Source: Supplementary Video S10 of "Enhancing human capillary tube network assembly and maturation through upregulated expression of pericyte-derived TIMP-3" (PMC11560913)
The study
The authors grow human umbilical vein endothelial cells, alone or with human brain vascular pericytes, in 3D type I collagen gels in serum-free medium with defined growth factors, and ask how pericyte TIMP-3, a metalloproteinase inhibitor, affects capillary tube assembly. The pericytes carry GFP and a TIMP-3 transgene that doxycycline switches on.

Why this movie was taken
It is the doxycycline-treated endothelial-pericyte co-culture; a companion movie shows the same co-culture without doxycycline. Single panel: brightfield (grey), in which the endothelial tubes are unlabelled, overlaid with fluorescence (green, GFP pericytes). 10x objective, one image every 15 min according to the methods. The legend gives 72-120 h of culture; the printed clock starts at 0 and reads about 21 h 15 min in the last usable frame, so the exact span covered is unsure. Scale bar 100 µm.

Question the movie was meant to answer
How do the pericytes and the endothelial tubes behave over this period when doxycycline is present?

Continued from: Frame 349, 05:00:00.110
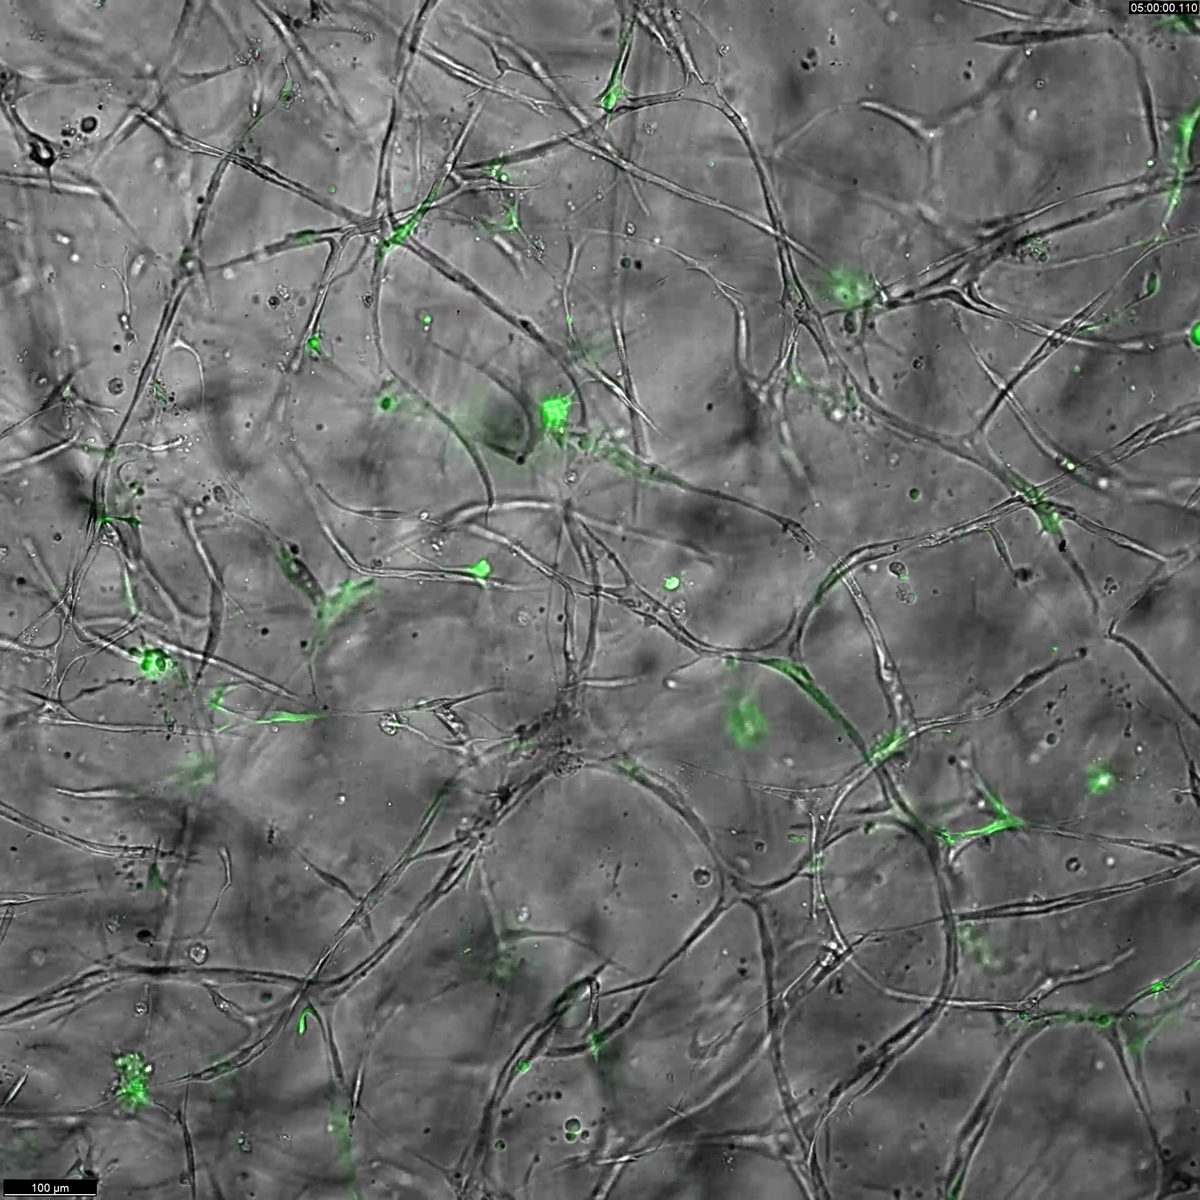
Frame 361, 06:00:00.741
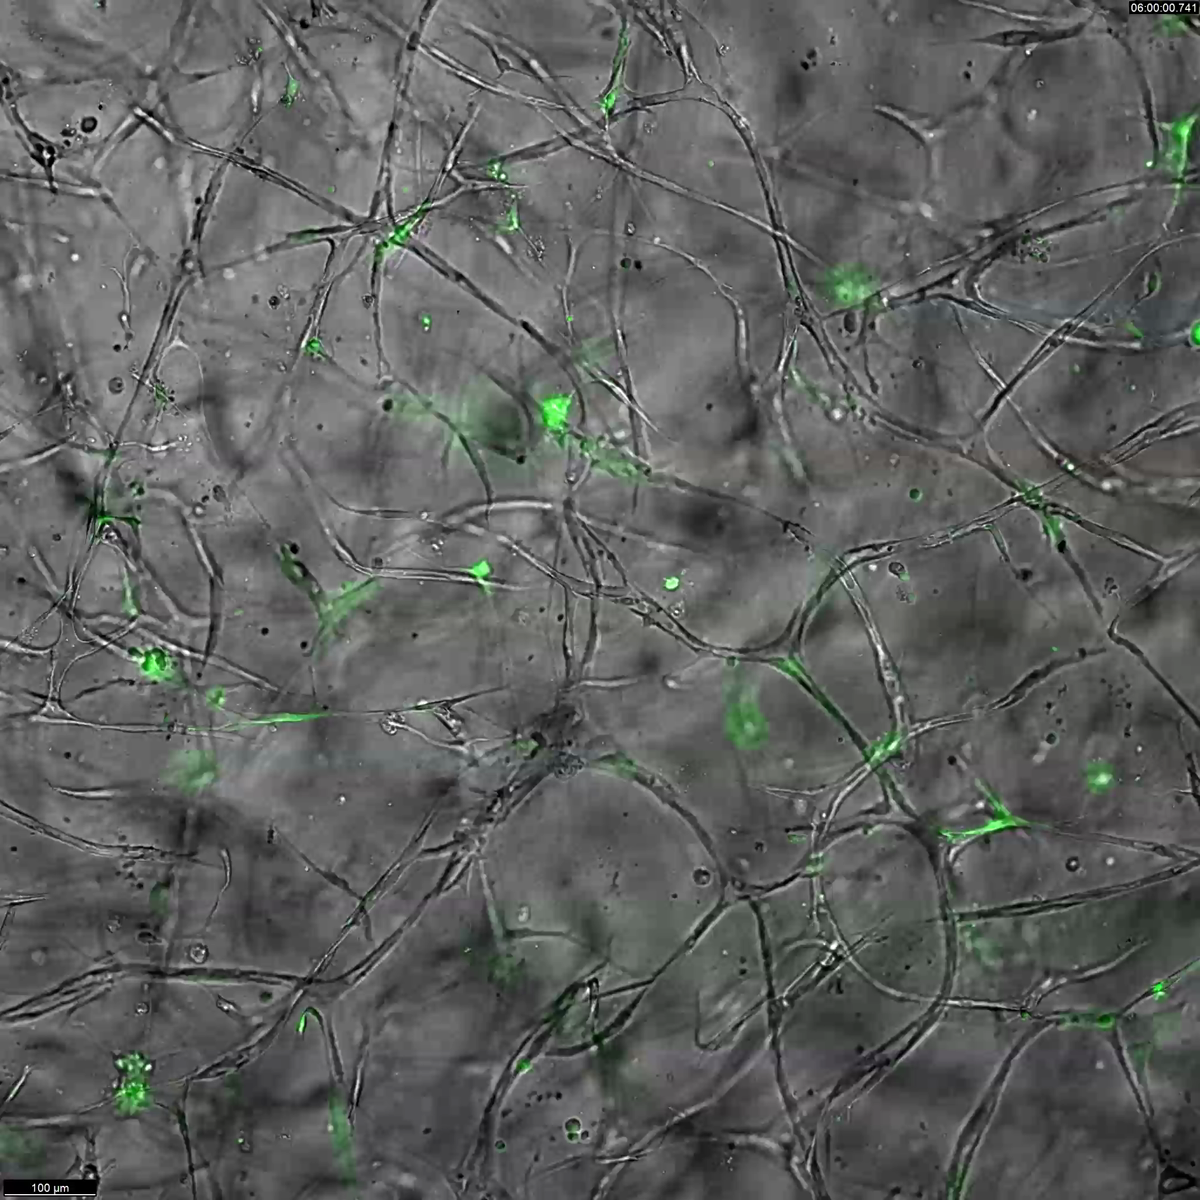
Pericytes keep probing for endothelial strands, extending or withdrawing within an hour while the network barely changes. At upper centre, left of the bright clumped cell, a pericyte moves its signal off a dark, rounded body and onto the curved endothelial tube beside it. In the last half hour or so the signal round that body falls to about a third while that over the nearby tube rises by half or more, reaching some 40-60 µm along it. This fits the living cell flowing onto the tube and leaving a compact remnant behind, although blur prevents proof of contact. The out-of-focus pericyte below the right-of-centre tube, in contrast, stays where it is, with no clear extension toward that tube.

Other pericytes contract. At lower left, the angular process beside the streaked cell collapses into a rounded body, and the upper-right cell gathers into a broader wedge as its lower extension dims. The pericyte clump at the lower-left edge keeps its GFP, so it remains intact though immobile.

At right, an endothelial sprout advances about 30 µm and appears to reach a neighbouring strand, a possible anastomosis. Pericyte approach to tubes is therefore still possible with doxycycline, but TIMP-3's effect on its rate remains untested here.

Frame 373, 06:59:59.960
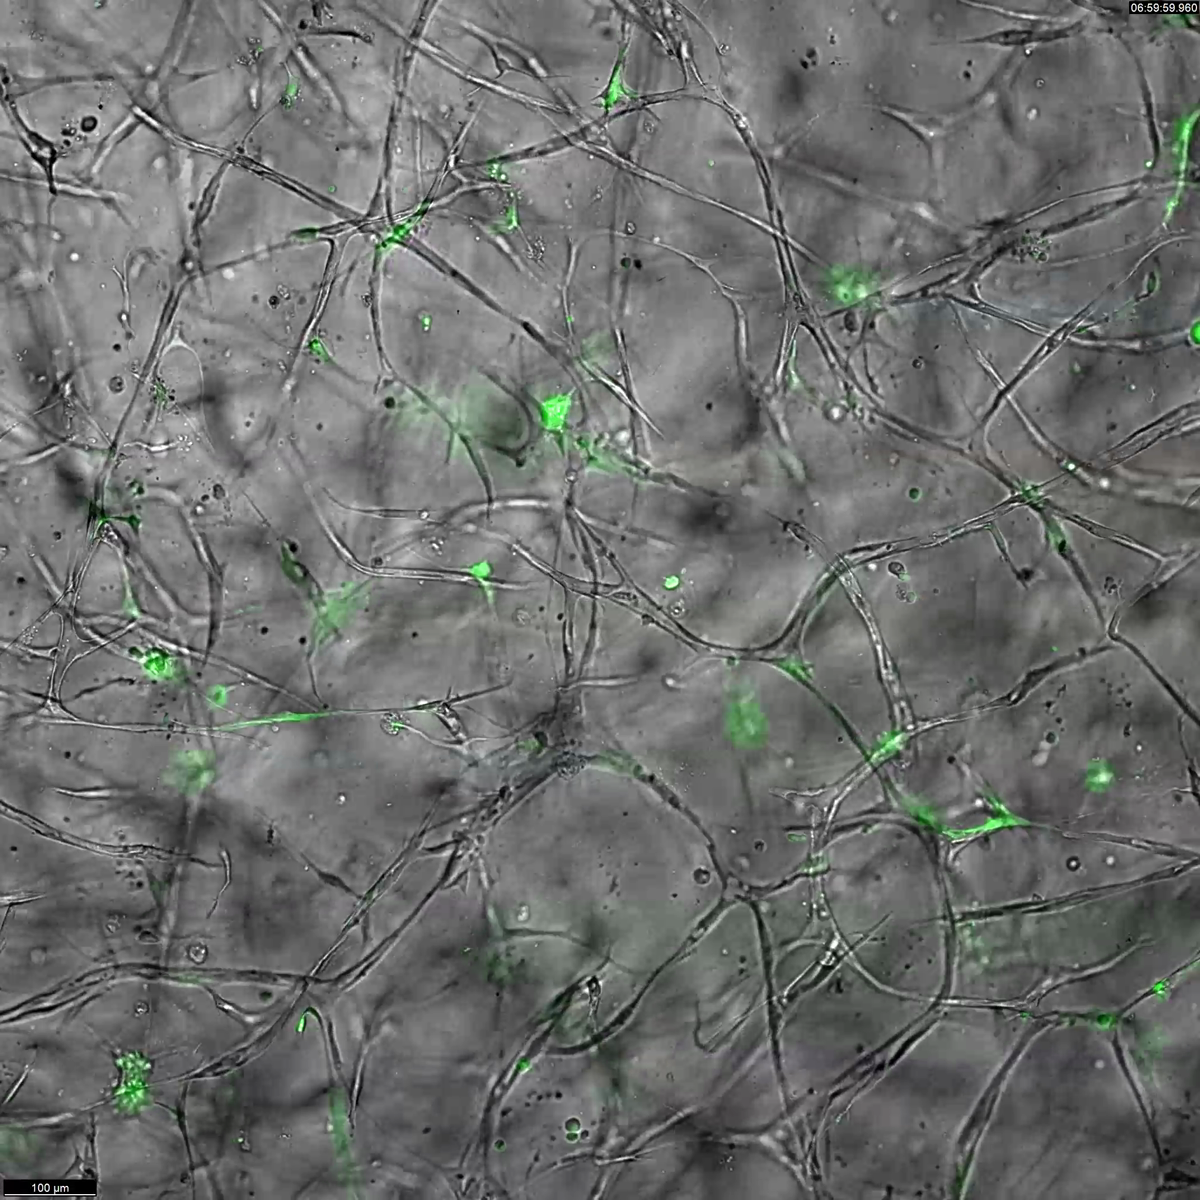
Pericytes are redistributing along the tubes by local contraction and re-elongation, and late in the hour endothelial cells lose a connection. The thin strand running from the junction below the bright clumped pericyte to the looping tube right of centre is continuous until about 06:45, then shows a gap in its middle, while the segments on either side stay in focus. This fits a strained strand giving way, or its cells parting, though a dip out of the plane is not yet excluded. The rest of the network keeps its layout and narrow calibre.

On the descending strand right of centre, the continuous pericyte signal thins in the middle, leaving one patch at the upper junction and another near the lower one. Farther down, signal shifts about 40 µm to the fork beside the process-bearing pericyte. Process retraction and body flow along the tube probably explain both, although neighbouring cells cannot be separated reliably.

The upper-right pericyte reverses its previous gathering, narrowing from a wedge into a long streak, so that contraction was transient. In contrast, the uppermost central pericyte gathers into a triangular body, and the one near the lower-right edge becomes compact.

A right-hand endothelial sprout may advance some 20-25 µm, but depth could contribute. Pericytes still pull and reattach with doxycycline present; crawling over existing tubes may not need the proteases TIMP-3 blocks.

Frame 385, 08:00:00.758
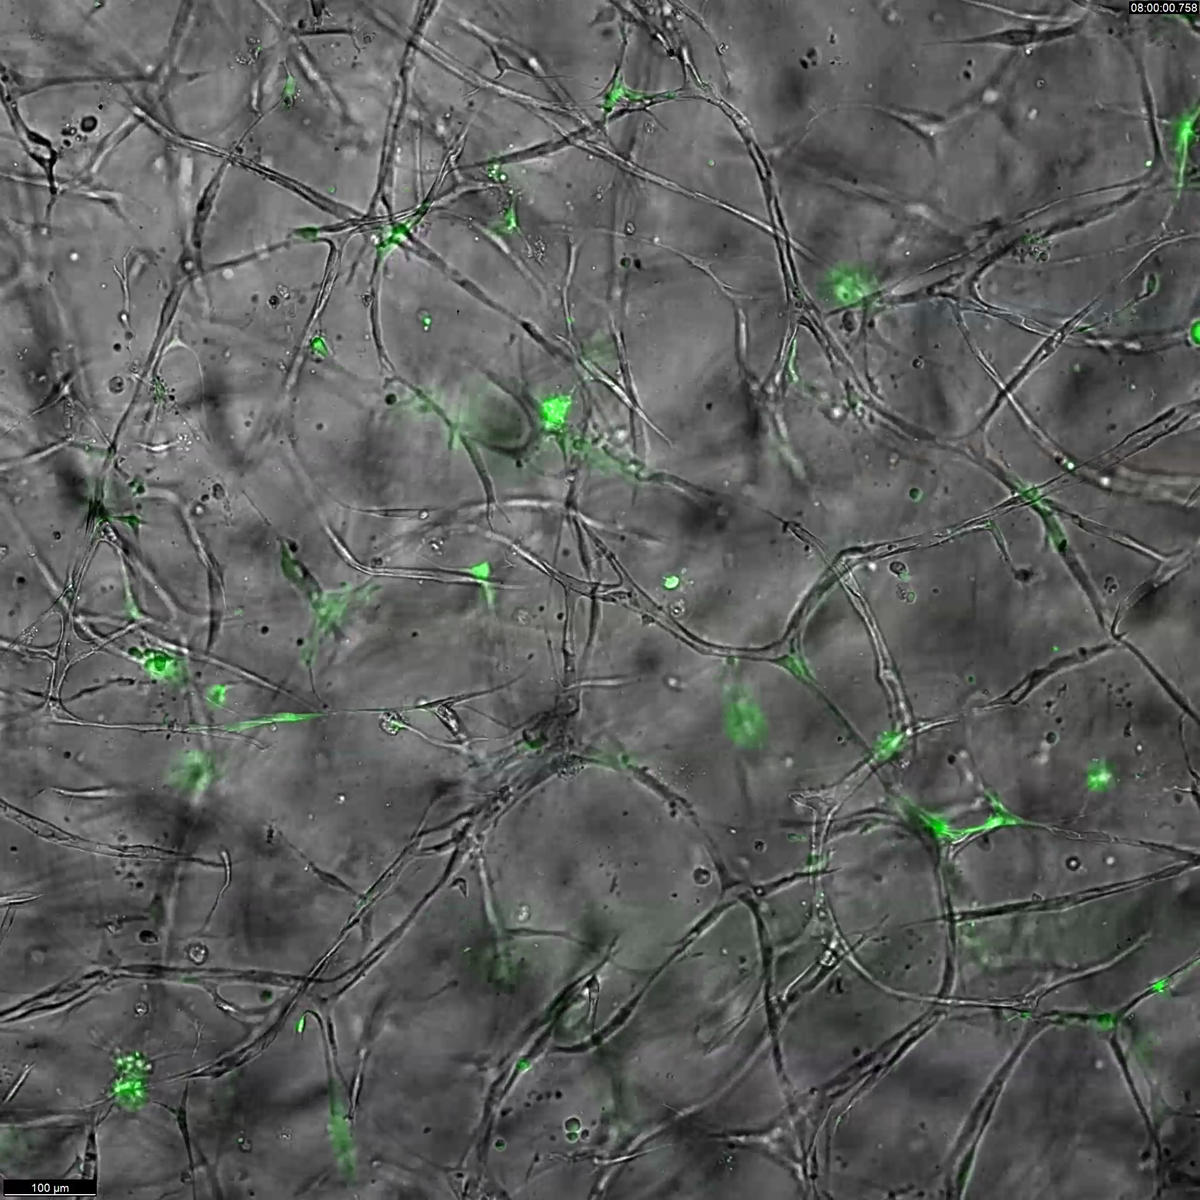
Pericytes keep alternating between contraction and spreading while holding their places on the tubes, and the endothelial network barely changes. At the fork beside the process-bearing pericyte, the diffuse signal that had shifted down the strand gathers early in the hour into a bright, compact body. It stays linked to its neighbour by a continuous band, although a move into focus may add brightness. The upper-right pericyte shortens and broadens again, so its long streak was also transient. Such reversals fit cycles of actomyosin contraction and adhesion renewal rather than sustained migration.

Other pericytes elongate: the uppermost central cell flattens from a triangle along its tube, and signal at the right-hand branch point becomes a more continuous streak down the branch. Left of centre, the out-of-focus pericyte extends a process downward toward a nearby strand. The lower-left-edge clump stays granular and in place with its GFP undiminished, so it shows neither spreading nor loss.

The two ends of the interrupted endothelial strand stay apart throughout, so the gap is not a passing lapse in focus. Other endothelial branches stay narrow without convincing new fusion or retraction; some lower loops blur through focus drift.

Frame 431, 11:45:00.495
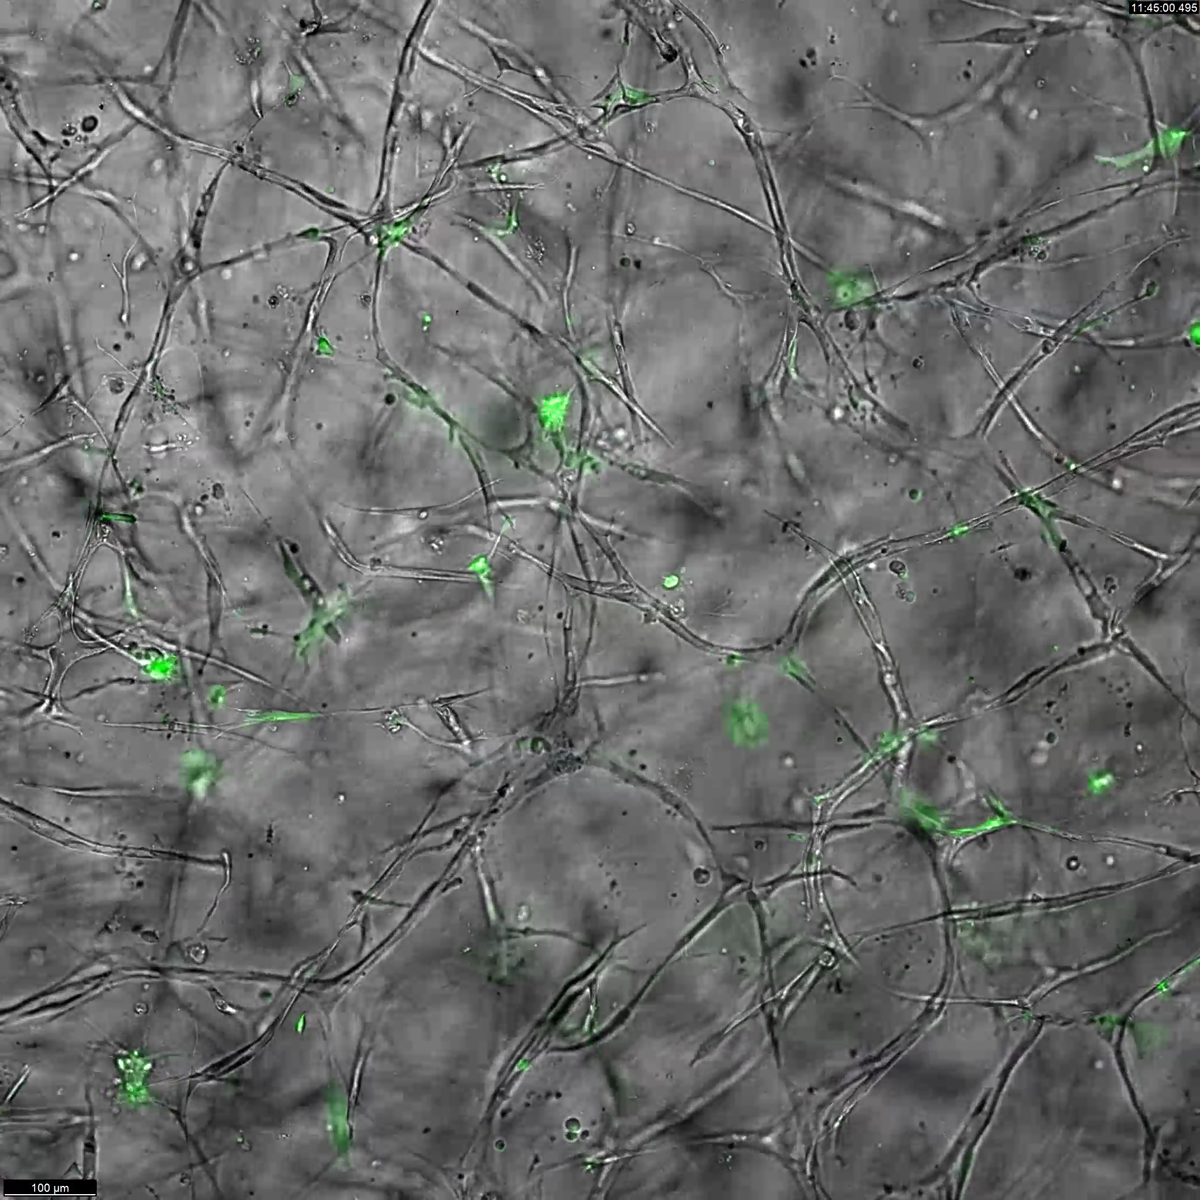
Pericytes are still changing direction along the network, while endothelial cells give up one connection and extend another branch. The upper-right pericyte first gathers its elongated body, then after roughly two hours sends out a broad process of about 60-75 µm, nearly perpendicular to its old axis, as its downward extension disappears. This fits repolarization, with a new actin-driven front and release of old adhesions. Signal also shifts some 40 µm along the tube away from the right-hand branch point and briefly brightens, probably body flow along an existing surface. At upper centre, pericyte signal now aligns with the curved tube, strengthening the case for contact.

The two ends of the broken endothelial strand beyond the bright clumped pericyte draw apart, leaving a gap of roughly 40-70 µm. The stub on the pericyte side thickens, as expected when a strand under tension recoils. At lower right, by contrast, a sprout lengthens about 35 µm into the large loop. The far side of that loop and the strand above the right-hand branch point fade gradually without tips pulling back, so they have more probably left the focal plane than regressed. Most main branches stay narrow and intact, and the relation of this local loss to TIMP-3 is unknown.

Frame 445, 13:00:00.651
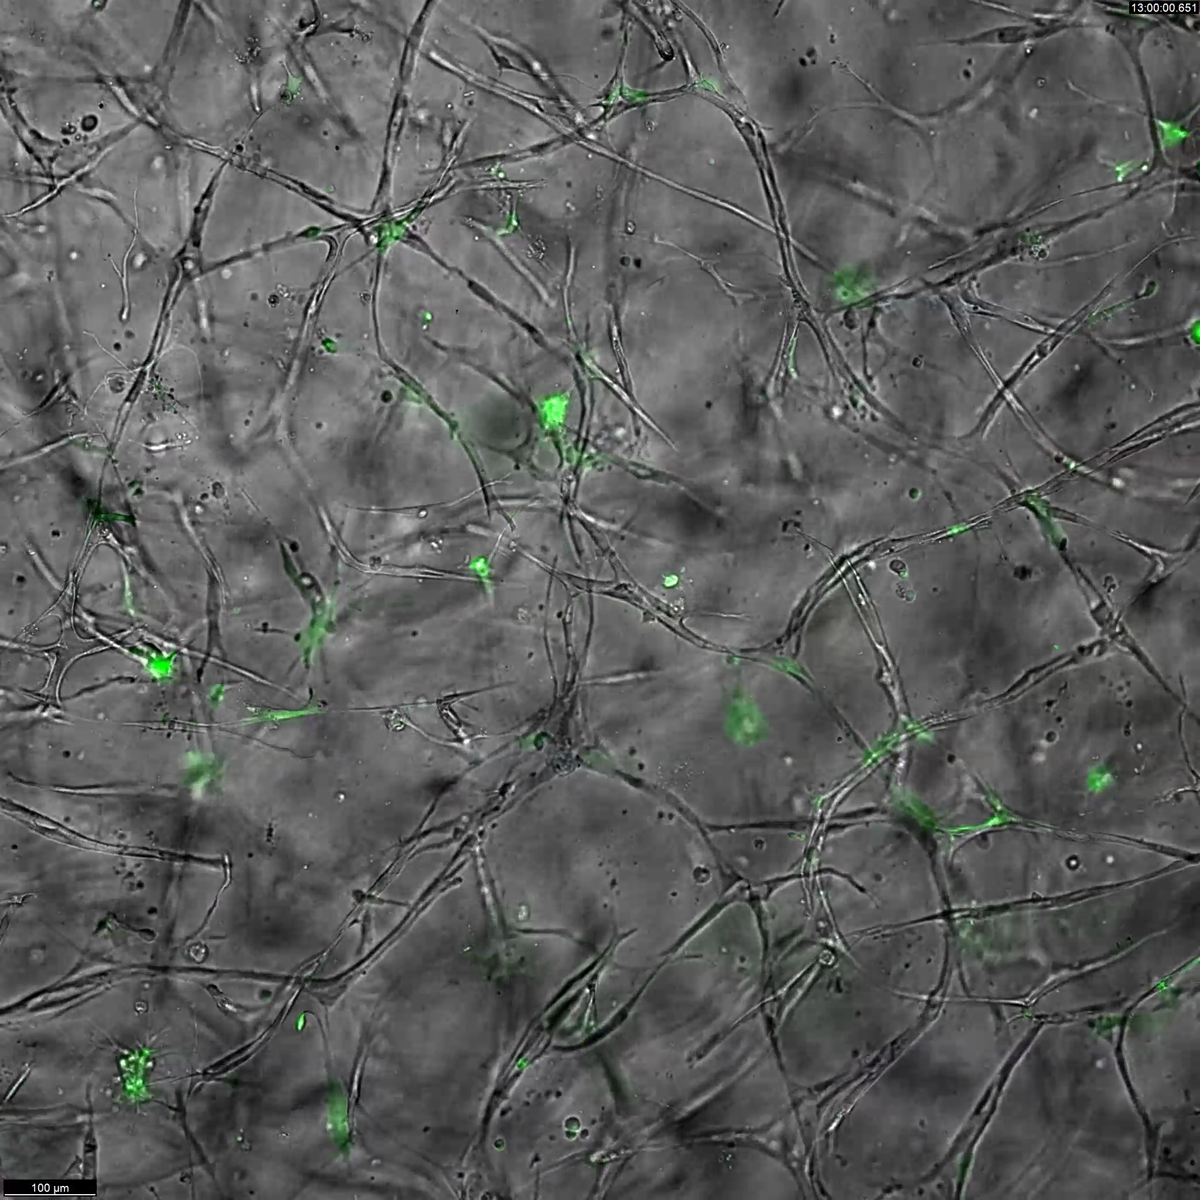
Endothelial cells maintain their network over this 75 minutes while several pericytes pull in or realign their processes, so the co-culture is remodelling mainly at the level of cell shape. The upper-right pericyte does not consolidate its new broad process: the process loses some reach and its middle thins, leaving a distal patch apparently separated from the body. Partial retraction under actomyosin tension is likely, although the link may lie out of focus or the patch may belong to another cell.

Left of centre, the out-of-focus pericyte draws its spread processes into a narrower streak beside the endothelial strand. At the tube junction above the process-bearing pericyte, patchy signal becomes a longer streak along the tube, fitting re-spreading there. The bright clumped pericyte near the hub stays in place.

Endothelial tubes remain narrow, without convincing further breakage. The sprout growing into the lower-right loop advances another 20-25 µm toward the strand opposite, so invasion continues; other strands that seem to join at the end appear with a focus shift. None of this can be assigned to TIMP-3.

